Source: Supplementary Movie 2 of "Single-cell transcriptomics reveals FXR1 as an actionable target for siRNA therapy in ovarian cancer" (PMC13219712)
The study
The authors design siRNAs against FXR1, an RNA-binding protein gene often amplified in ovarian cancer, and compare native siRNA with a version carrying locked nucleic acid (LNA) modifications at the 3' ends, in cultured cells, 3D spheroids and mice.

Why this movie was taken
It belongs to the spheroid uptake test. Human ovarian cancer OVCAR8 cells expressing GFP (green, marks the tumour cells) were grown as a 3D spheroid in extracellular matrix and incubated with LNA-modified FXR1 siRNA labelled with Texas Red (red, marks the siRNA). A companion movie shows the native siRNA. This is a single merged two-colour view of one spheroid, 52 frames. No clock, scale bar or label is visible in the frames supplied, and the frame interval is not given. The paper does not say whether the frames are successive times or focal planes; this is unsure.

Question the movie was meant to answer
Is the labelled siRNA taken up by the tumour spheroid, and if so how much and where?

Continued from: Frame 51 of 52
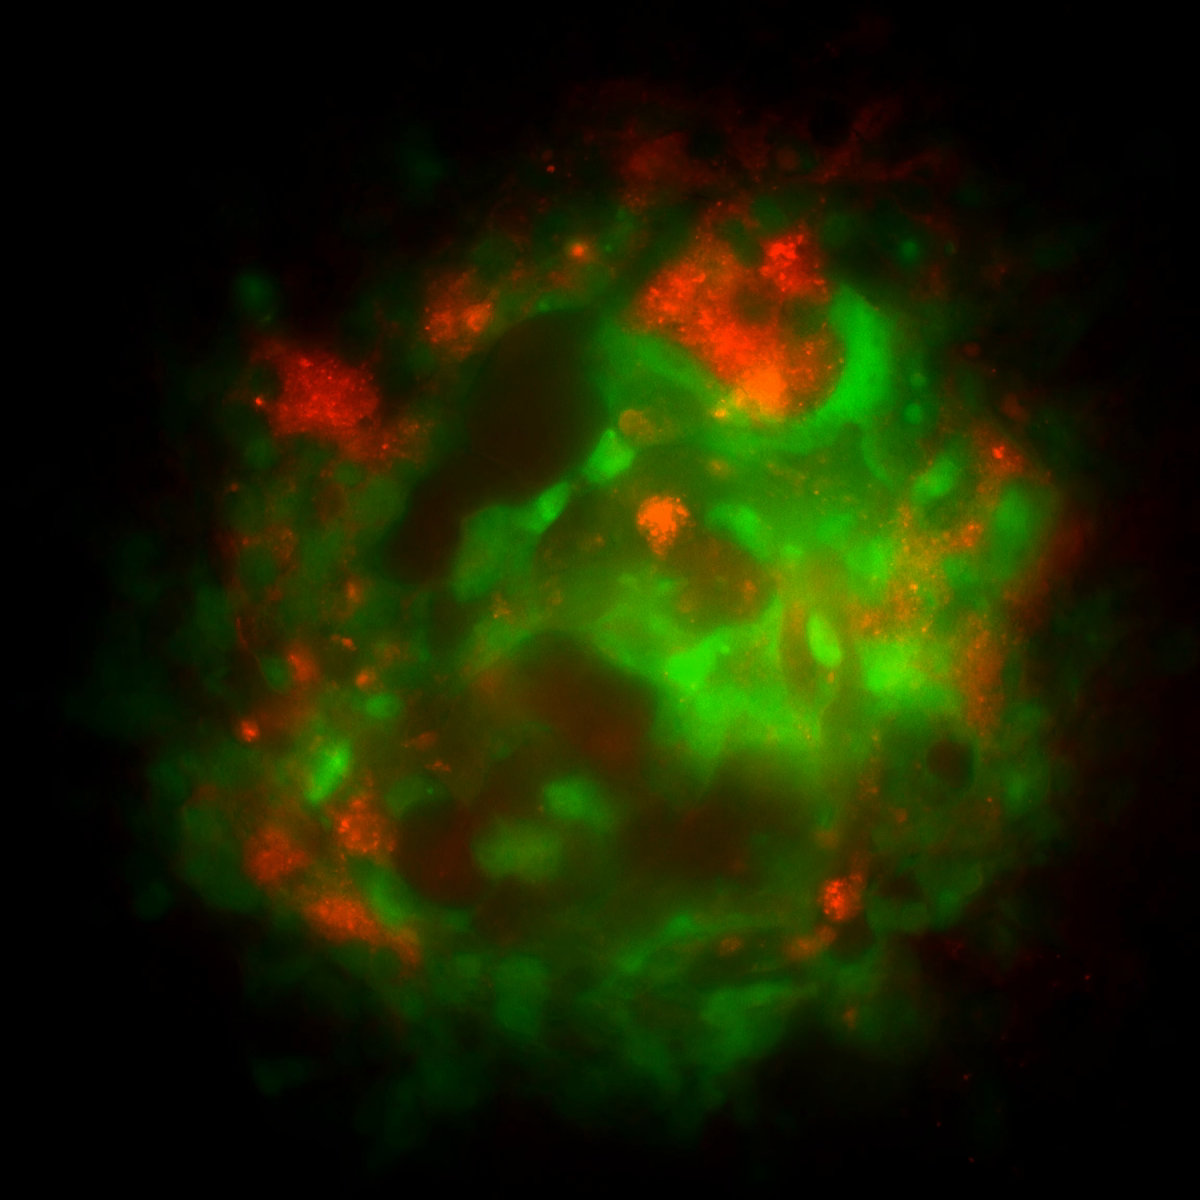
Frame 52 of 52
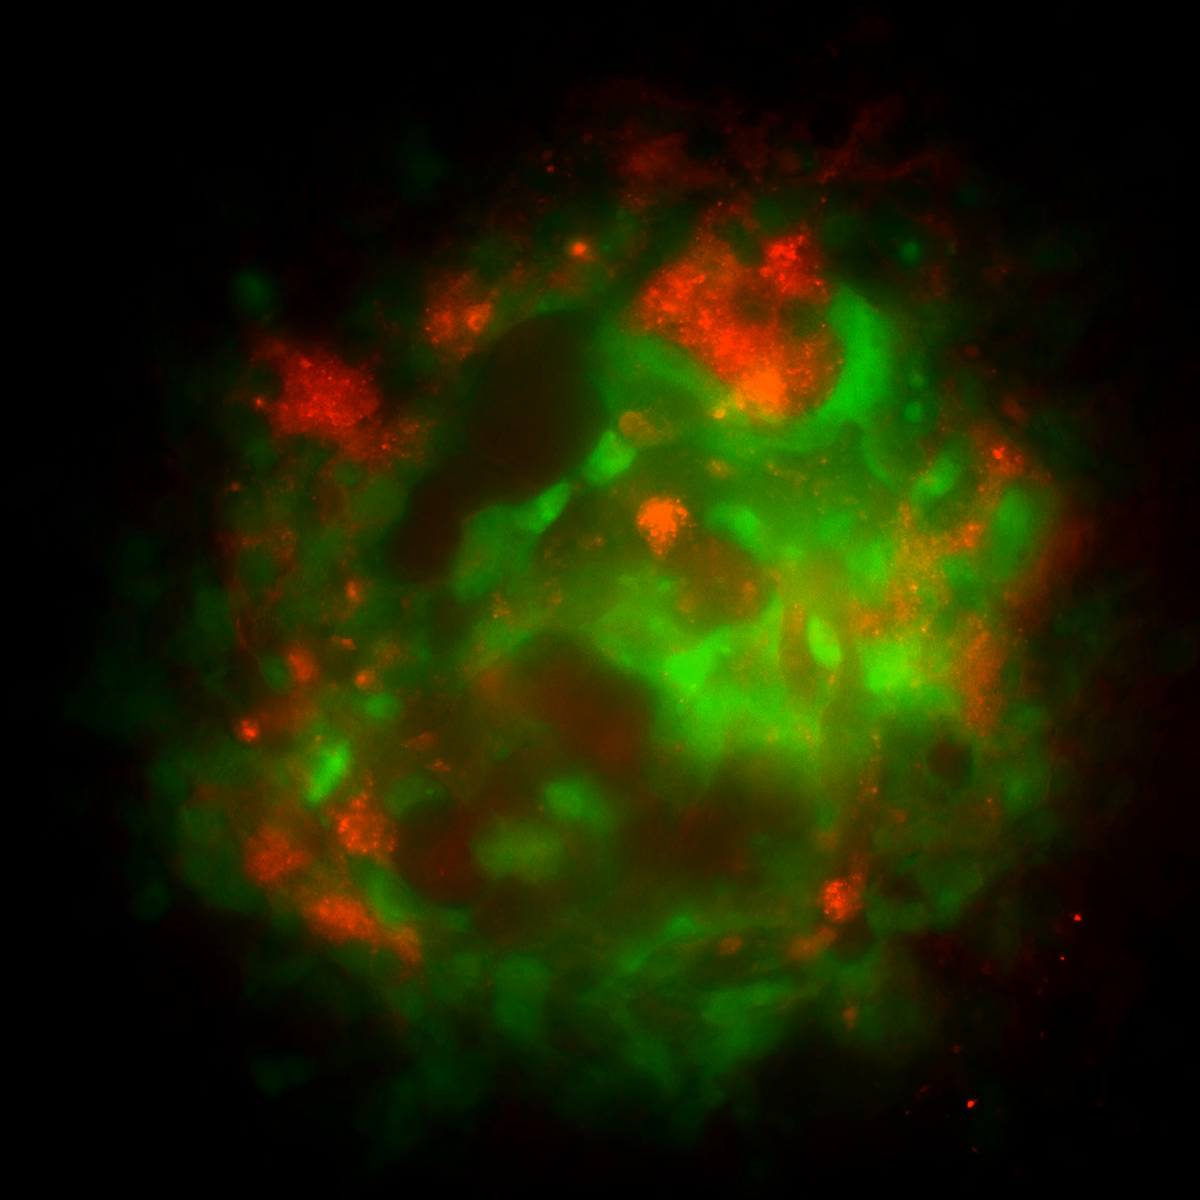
The spheroid's signal shifts broadly in this last step, but probably not because it takes up more siRNA. Texas Red brightens by about 12% across the half of the spheroid away from the crescent, in cells and cavities alike, while GFP dims by about 7% around the crescent. A change this smooth, spanning unlike structures in one step, points to altered focus or illumination. The granular bodies inside the crescent, the deeper grainy body and the peripheral clusters keep their pattern of Texas Red, and no single cell gains label out of step with its neighbours. The most distinct puncta among the GFP-positive cells outside the crescent stay almost in place, so this step adds no support for vesicle transport. Slow-moving endosomes and surface-bound aggregates both remain possible.

Outside the spheroid, compact Texas Red specks change position and some are brighter than those seen a frame earlier, while the nearby cells hold still. They are probably siRNA aggregates or labelled debris drifting near the rim. Some label therefore remains outside and mobile. Particles this compact may penetrate poorly, and they say little about how much dissolved siRNA is left.

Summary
OVCAR8 cells form a cavity-containing spheroid that siRNA must penetrate and enter before it can silence FXR1. The frame interval is unknown, so times are frame numbers. Texas Red is sparse and mostly peripheral at frame 1. By frame 13 it concentrates in peripheral clusters, GFP-poor granular bodies cupped by GFP-bright cells, and a deeper grainy body, implying binding or trapping. The near-global jump at frame 14 follows the brightness already present in every region, so it was almost certainly a change in exposure or display.

Those main depots then largely hold their label, though their brightest parts sit at the top of the display range, which hides further gain. From about frame 25 small new bodies near the rim load steadily while the haze around them stays flat. A GFP-positive body embedded in the granular mass dims and then loses its remaining GFP in one step between frames 27 and 28, probably by membrane rupture. A second rounded GFP-positive body gains Texas Red with little GFP loss, then slowly loses its outline after frame 34. GFP also falls in some cells within the lower cavities, but not across the field, so general bleaching is a poor explanation.

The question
Yes for accumulation, only partly for uptake by cells. Labelled siRNA is scarce at frame 1, strong in selected bodies by frame 13 and retained through frame 52. The gain before frame 14 cannot be blamed on that step: the granular bodies rise while equally bright peripheral material does not. The amount is substantial locally but cannot be quantified without calibration. Most label lies in GFP-poor granular bodies and peripheral clusters, with puncta among some GFP-positive cells and new compact foci near the rim later; the crescent's GFP-bright cells stay nearly unlabelled. Stable landmarks favour a time series, but widefield-like blur limits depth. In the companion movie of native siRNA the red signal is weak, follows the GFP pattern as spill-over or diffuse haze would, and forms no comparable depots. That fits greater accumulation of the LNA version, but the two movies show one spheroid each, with different structure and unknown matching of settings. Living-cell uptake is plausible, not proven; cytosolic release and silencing are untested here.

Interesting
1. GFP-poor bodies retain the most label. Where the embedded body lost its GFP, Texas Red was low at first and rose only afterwards, so siRNA may enter or bind cells once they fail. Dying cells may act as siRNA sinks, diverting drug from living targets. Confidence is moderate for retention, low to moderate for death. A viability dye, a caspase reporter and a labelled scrambled siRNA would separate death from sequence effects.

2. Small sites near the rim and beside the large cavity fill between frames 25 and 52, some several-fold, while their surroundings stay level. This could be slow endosomal loading or gathering in debris; confidence is high that they brighten, low on what they are. Puncta outside the crescent become sharper, but a rise in their number is uncertain because focus there changes. Endosomal trapping is a known hurdle for siRNA (PMC7156650), so confocal imaging with endosome markers, endocytosis inhibitors and a galectin reporter of membrane damage would test entry and escape.

3. The cavities all carry a faint, even Texas Red haze, above the near-dark medium; the large elongated cavity has about half that of a lower one. Dissolved siRNA, out-of-focus light or autofluorescence could cause it, and its lining cells may limit entry. Confidence is low. Fluorescent dextran, junction staining and optical sectioning would distinguish a barrier from blur.

